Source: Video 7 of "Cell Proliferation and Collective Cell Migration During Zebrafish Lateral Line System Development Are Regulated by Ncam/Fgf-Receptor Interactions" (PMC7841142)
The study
The authors use morpholinos to knock down cell adhesion molecules of the Ncam1 family in zebrafish embryos and examine development of the posterior lateral line. In untreated embryos its primordium (PrimI), a group of cells, normally travels along the horizontal myoseptum to the tail tip between about 24 and 48 hours post fertilization (hpf), depositing cell clusters called proneuromasts.

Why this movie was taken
It is one of several time-lapse movies of living, anaesthetised, agarose-embedded embryos. This embryo received ncam1b-ATG-Mo, a morpholino against the start codon region of ncam1b. It carries ClaudinB::lynGFP, a membrane-targeted GFP used to see lateral line cells, shown in greyscale. Single panel; 10x objective; an arrowhead marks PrimI in the first frame. Imaging began at 28 hpf, one image every 15 min; the printed clock (read as h:min) runs from 00:00 to 18:30, although the methods state 17 h. Scale bar 100 µm. A later arrow is not explained.

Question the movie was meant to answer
How does the primordium behave over time in an embryo injected with the ncam1b morpholino?

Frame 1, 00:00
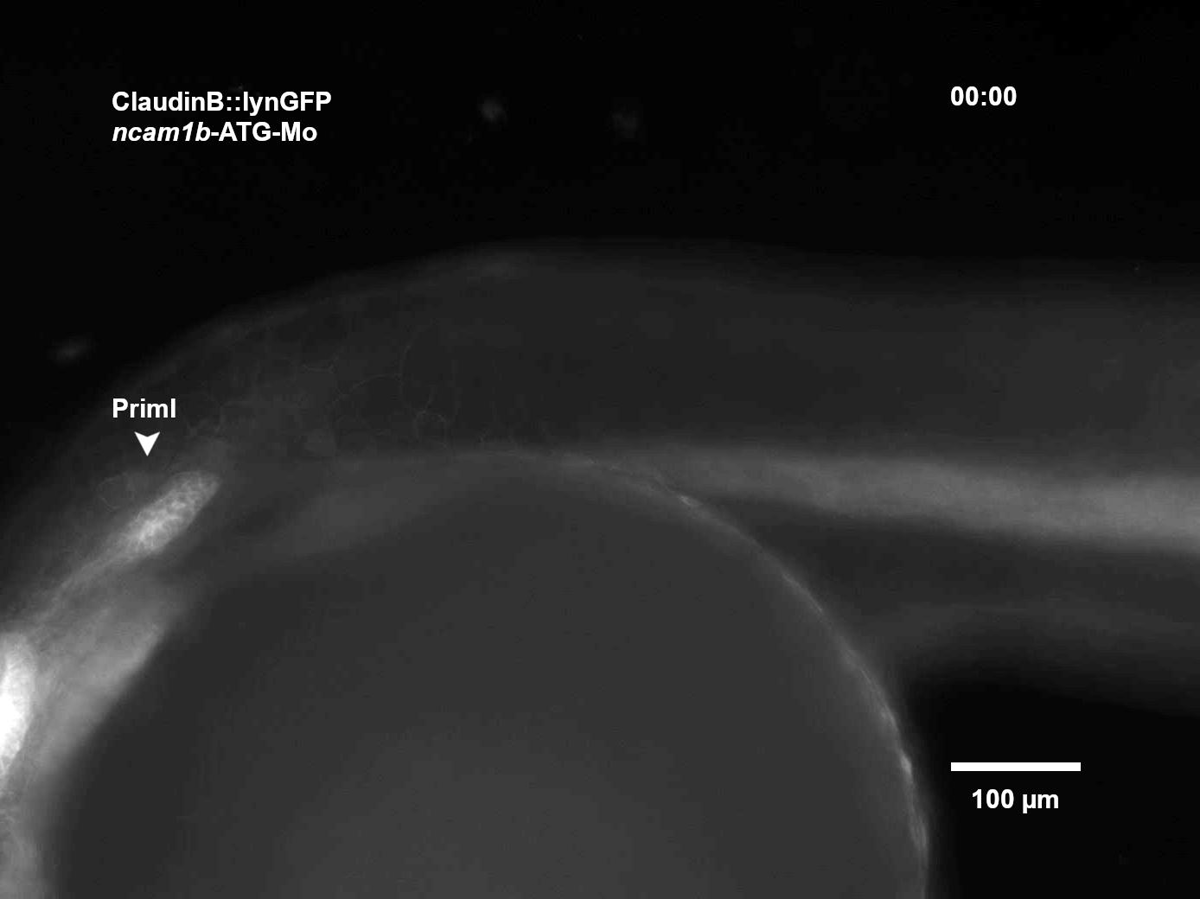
The posterior lateral line primordium is a cohesive collective of roughly a hundred cells that normally crawls along the horizontal myoseptum to the tail, carrying the sensory axons and glia behind it and depositing proneuromasts. From other work, its leading cells follow a stripe of Cxcl12a through the receptor Cxcr4b, while trailing cells express Cxcr7b, which removes the ligand and keeps the gradient pointing tailward. Wnt signalling in front and FGF signalling behind organise the trailing cells into epithelial rosettes, the future proneuromasts. All this requires cells that adhere yet can still rearrange, so the experiment asks whether the collective still migrates, holds together and deposits clusters when Ncam1b is reduced.

At 28 hpf, PrimI is a compact, elongated group about 100 µm long, still beside the front of the yolk. Its lynGFP-labelled membranes form a dense mesh of packed cells, so it has assembled and remains cohesive. A fainter strand tapers back toward the very bright tissue at the head side, probably otic or ganglion-associated epithelium. No deposited proneuromast is evident. The diffuse band along the trunk is probably the out-of-focus pronephric duct, which also expresses this reporter. With migration normally starting near 24 hpf, the position suggests little progress, but one frame cannot separate delayed onset, slow movement or general developmental delay.

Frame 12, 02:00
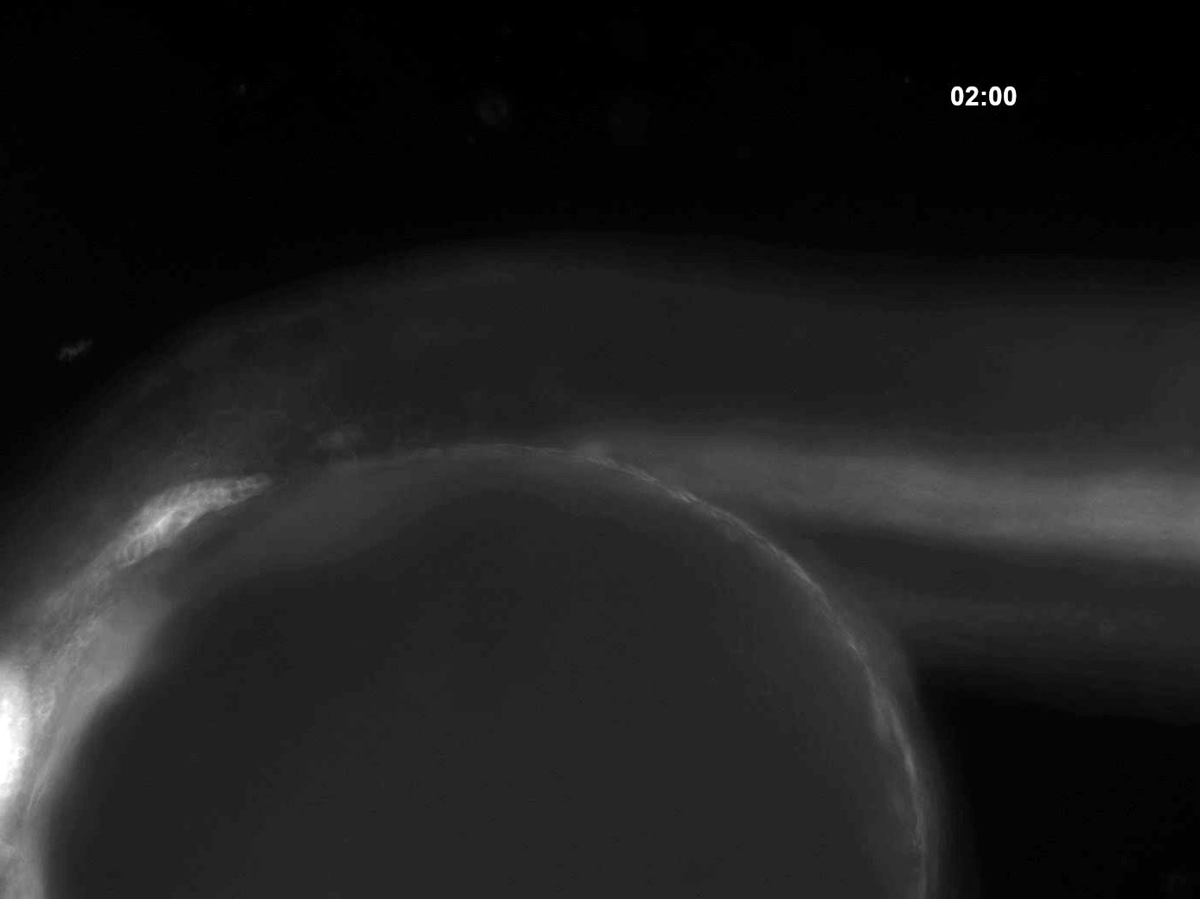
The front of the primordium has begun to advance, but the rear has hardly followed, so the collective is stretching more than it is travelling. Its leading edge gains only about 10 µm in the first hour and about 30 µm in the second, while turning from its oblique course over the yolk toward the trunk axis and narrowing to a tapered tip. This turn suggests the leading cells can polarise and respond to guidance, probably the Cxcl12a stripe, so migration is not abolished.

The lynGFP-outlined cells remain one continuous mass, so tip cells are not breaking away. A small, blurred lynGFP-positive group nevertheless lies separately some 50 µm ahead of the tip, and from 01:15 it moves tailward at about the front's pace. It may be a stray cohort of lateral line cells, though its origin is not shown.

Some lengthening accompanies normal migration, but here the trailing cells may be too weakly coupled to the front, too adherent to their surroundings, or simply late to become motile. Net progress is well below the roughly 0.8 µm/min (about 50 µm/h) reported for untreated primordia (PMC7688310). The late acceleration keeps a delayed start possible, and no proneuromast has separated.

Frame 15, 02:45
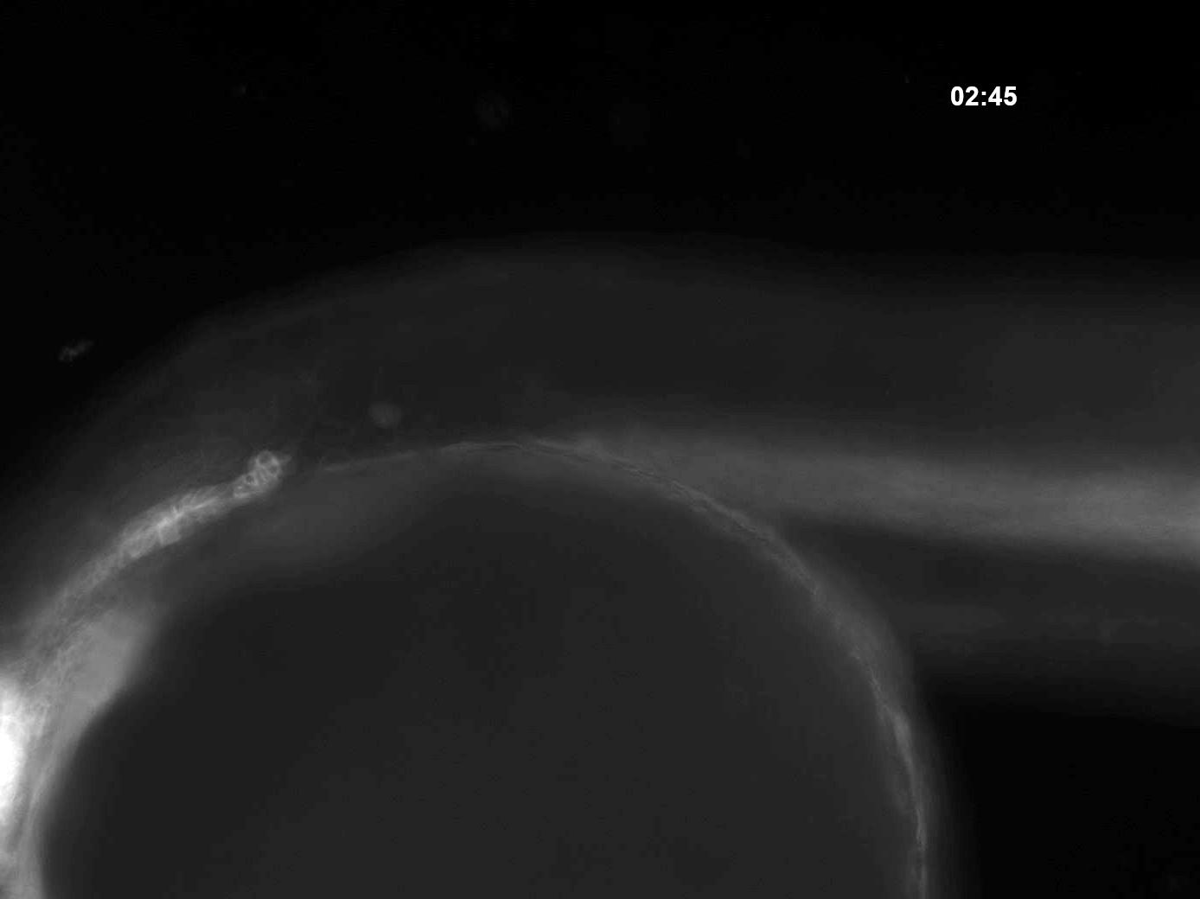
The front of the primordium is thinning and then balling up, while the main cell mass stays almost where it was. The leading cells first push on another 25 µm or so as a narrow strand. By 02:45 a handful of rounded cells, each with a distinct lynGFP outline, form a knob joined to the body by a thinner neck, and the tip has pulled back about 10 µm from its position at 02:30. The cells behind the neck still trail back toward the head, so stretching rather than shared translocation remains the main result.

Healthy leading cells are typically flattened and extend protrusions. Rounding with retraction therefore suggests that the tip cells have lost grip or polarity, or that adhesion is too uneven to transmit their pull rearward. Lower Ncam1b could contribute directly, or through FGF receptors, with which NCAM proteins interact in other systems. Cell division or early death could also round them. The neck makes the earlier apparent cohesion less secure, but no detachment is visible. The separate group ahead meanwhile moves about 30 µm further along the same course, so the path itself appears passable.

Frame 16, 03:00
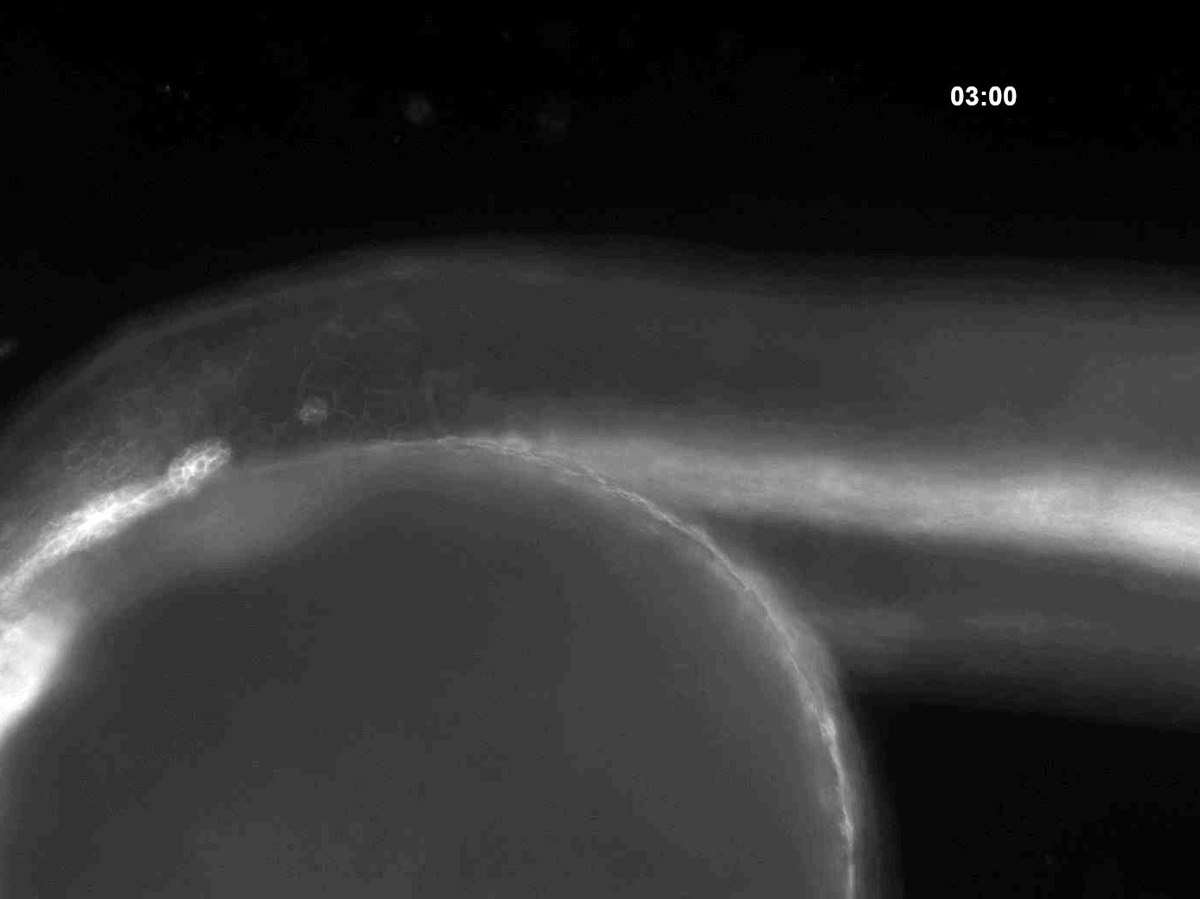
The leading cells stay together and edge forward while the main body barely follows. Measured against the yolk margin, because the whole embryo shifted in the field, the tip gains only roughly 10 µm in 15 minutes, and the neck and the cells behind it gain even less. The front knob has therefore lengthened into a blunt lobe of small, tightly packed cells outlined by lynGFP, still continuous with the body through the neck.

This compact lobe weakens my earlier suggestion that tip cells were rounding up, detaching or dying; they look more like a coherent cluster that retains some motility. Such a constriction could mean that pull from the front is poorly passed rearward, or that trailing cells are still immobile. Reduced Ncam1b could contribute to either, but this short interval cannot distinguish them.

The separate group ahead is now in better focus and shows several membranes, so it is probably a few adhering cells; it has stopped advancing and the front is beginning to close on it. Surface epidermal cell outlines have also come into focus and the image is brighter overall, so the stronger signal does not show increased reporter expression.

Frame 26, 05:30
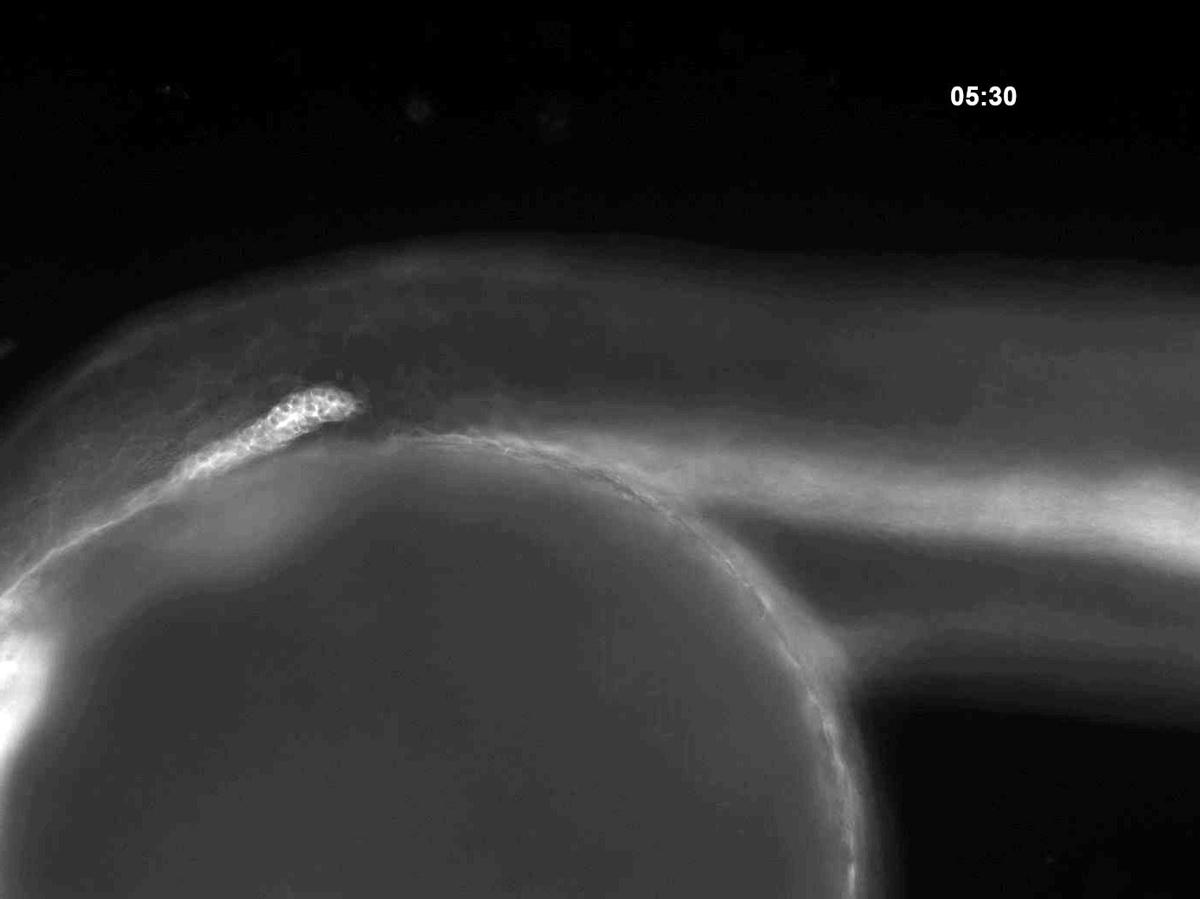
The primordium is now migrating as a unit, and its front meets and merges with the small separate group of lynGFP cells that lay ahead. The constriction behind the front lobe fills in within about half an hour. The front then closes on the group, touches it at 04:00, and by 04:15 the two form one mass, the group appearing as fainter, forked membranes at the tip. Adhesion on contact therefore seems intact, although overlap in depth is not excluded. The tip advances roughly 100 µm tailward overall, mostly before 04:15; about 35 µm of that comes in the single step when the group joins, so part of this spurt is addition of cells, not migration.

Meanwhile the thick rear of the mass draws forward, leaving only a thin strand toward the head. The neck was therefore transient, which weakens my earlier idea of poor front-to-rear coupling and favours a delayed or uneven start.

As the front slows, its cells regroup into a broader, shorter head with clear outlines. The slowdown could reflect weaker guidance or traction, or the stretch-and-compact cycle of a collective with unsteady adhesion; the morpholino's contribution is unproven. The strand may contain stretched trailing cells or future interneuromast cells. No proneuromast has been deposited.

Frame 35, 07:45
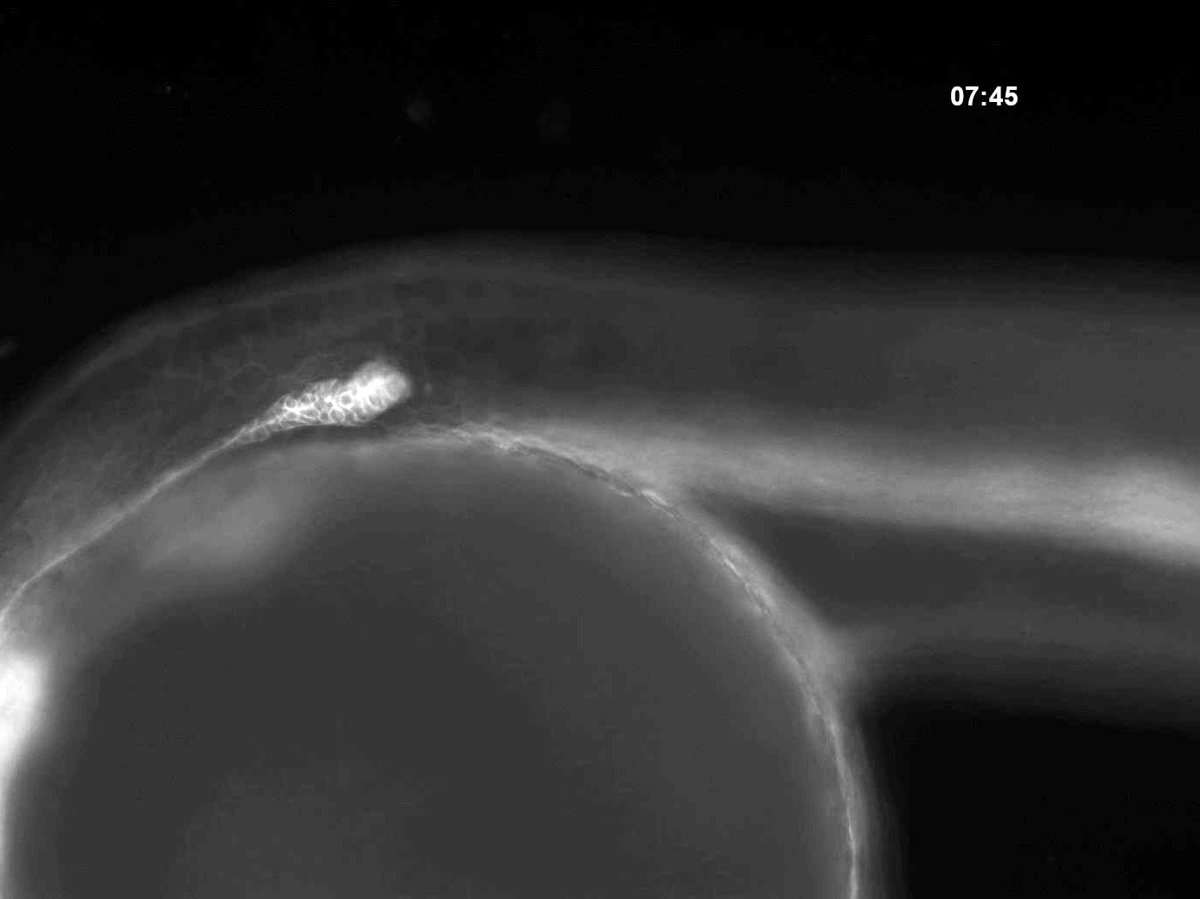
The primordium is condensing as it creeps forward: its trailing cells close up on a slow front. The rear moves first, drawing tailward roughly 50 µm by about 06:45, then slows; the tip gains only about 40 µm overall. At around 20 µm/h, this is far below normal, so the unified advance around 04:00 did not become sustained migration. By nearly 36 hpf, an untreated primordium would usually be well along the trunk, making a late start alone an insufficient explanation.

Cells stay tightly joined, and lynGFP outlines a continuous cobblestone body, arguing against wholesale loss of adhesion. By 07:45 the leading cells form a broad, bright lobe tilted slightly dorsally, perhaps piling up where traction or directional guidance is poor. Reduced Ncam1b could impair either, though morpholino toxicity remains possible.

The strand behind has thinned to a thread, probably stretched trailing or interneuromast cells. No proneuromast has separated, and I cannot identify clear rosettes at this resolution.

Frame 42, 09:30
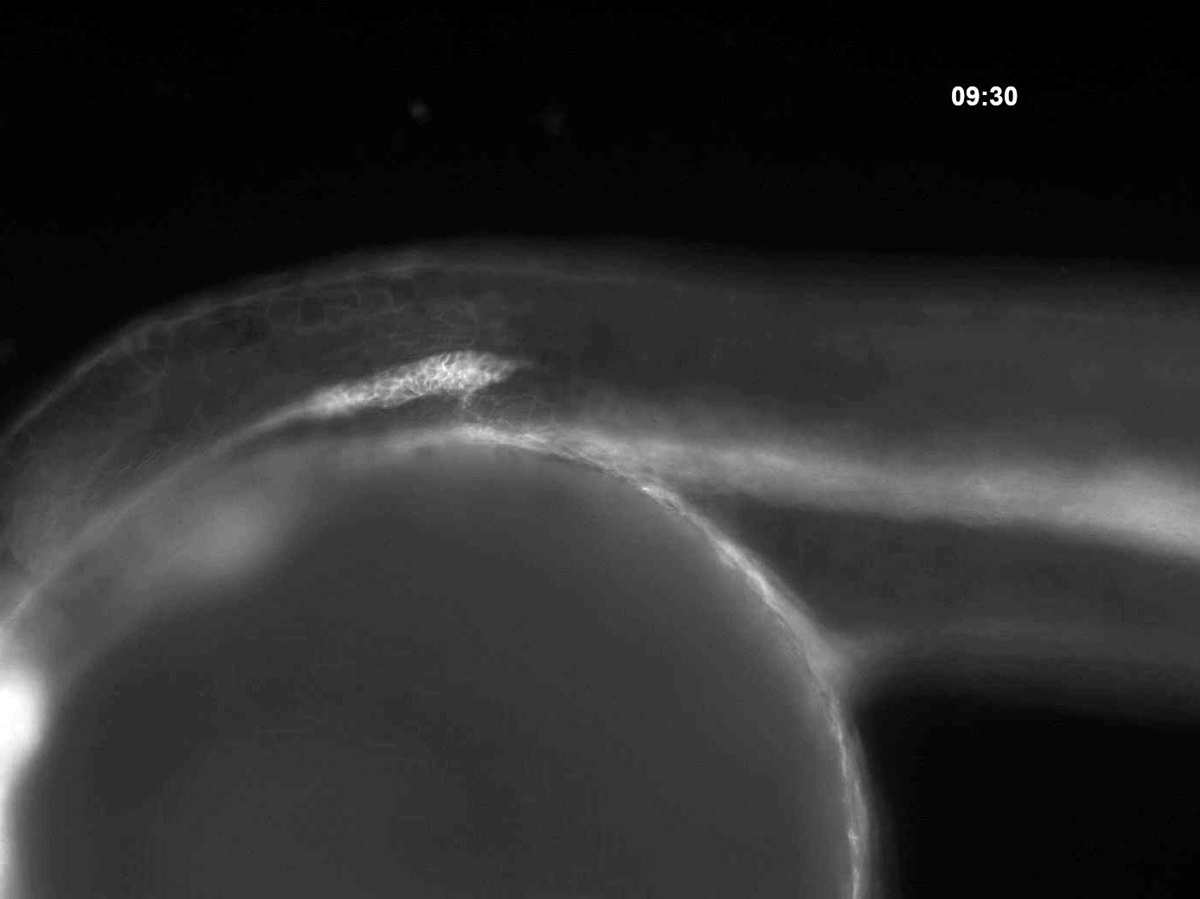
The primordium has begun to advance again, led by its front. The tip barely moves until about 08:15, then accelerates to cover roughly 80 µm by 09:30, and in the last half hour it runs at about 90 µm/h, faster than the roughly 50 µm/h average reported for normal primordia (PMC7688310). The trailing cells draw forward less, so the collective stretches by about half its length, supporting a stretch-and-compact cycle. The broad lobe flattens into a taper along the trunk axis with a fine pointed tip, suggesting that leading cells have repolarised and regained traction. The dorsal pile-up I noted was therefore a pause, not a lasting loss of direction.

From about 09:15, fine processes appear to span the gap between the front's underside and the yolk-side tissue. A faint mesh of similar lines was already there before the front arrived, and they stay in place as it passes, so they are more likely membranes of neighbouring epithelium than leading-cell protrusions probing ventrally.

The cells remain cohesive, with no proneuromast deposited. This pattern fits intermittent rather than abolished motility: when these cells move, they can move fast. Ncam1b's specific role remains unproven.

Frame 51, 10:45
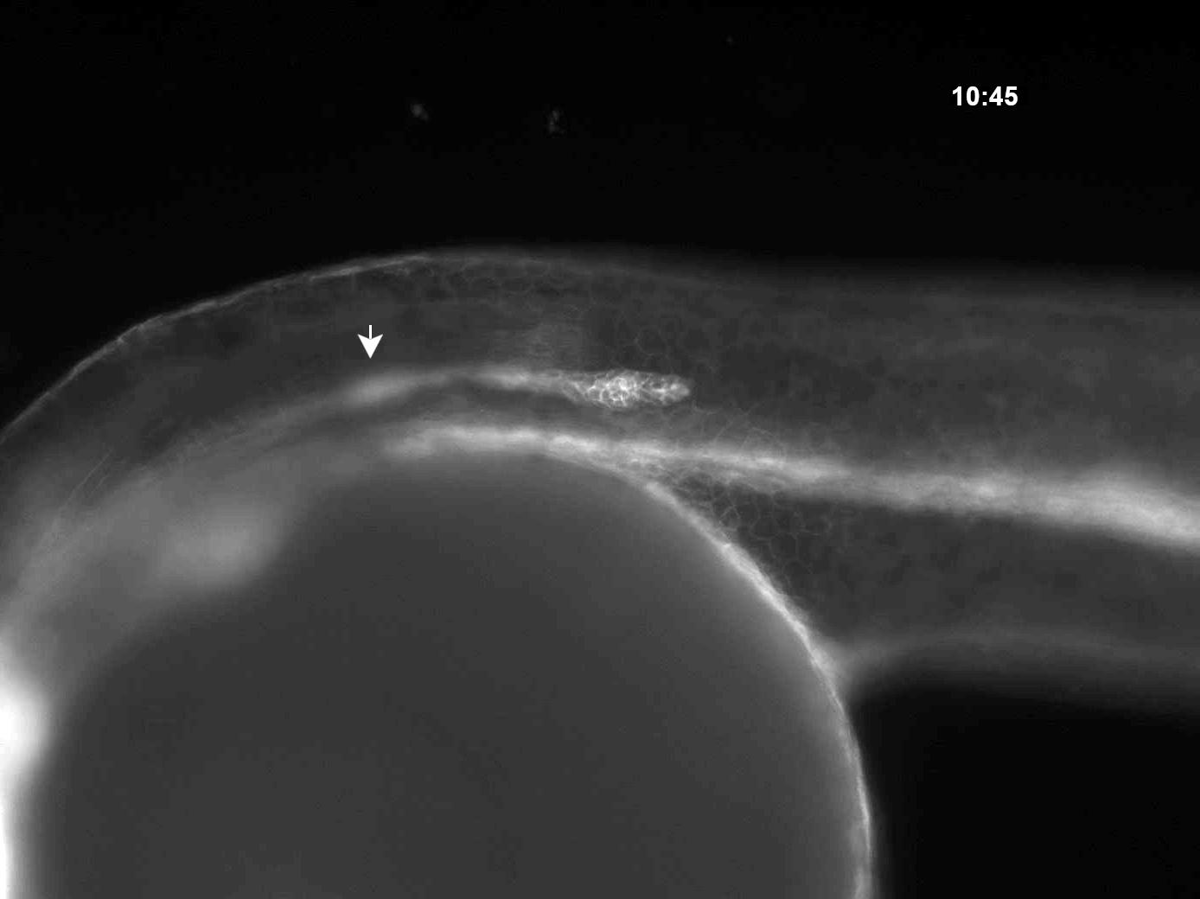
The primordium has both sped up and begun to release its first proneuromast, showing that its rear can slow and separate while its front keeps migrating. By 10:00 a rear cluster bulges behind a thin neck. Its cells move on at only about 30 µm/h, while the tip covers about 125 µm by 10:45, roughly 100 µm/h. The fastest step, some 50 µm, falls in the last 15 minutes; both the tip and the middle of the body shift, but a change of focus at that moment makes its exact size uncertain. The cluster, marked by the movie's own "proneuromast deposition" label, falls behind but is still linked by a strand, probably interneuromast or stretched trailing cells.

In other work, FGF-dependent rosettes form in the trailing region, and deposition is a progressive slowing of about 20 cells at the trailing edge until they settle (PMC1847803), so separation at this stage need not mean that the cluster has stopped. Deposition near 38 hpf is late, but guidance and cohesion now appear functional, favouring delay and interrupted movement over lasting failure. Ncam1b's specific role remains unproven. The cluster now lies out of focus, so its rosette organisation cannot be judged.

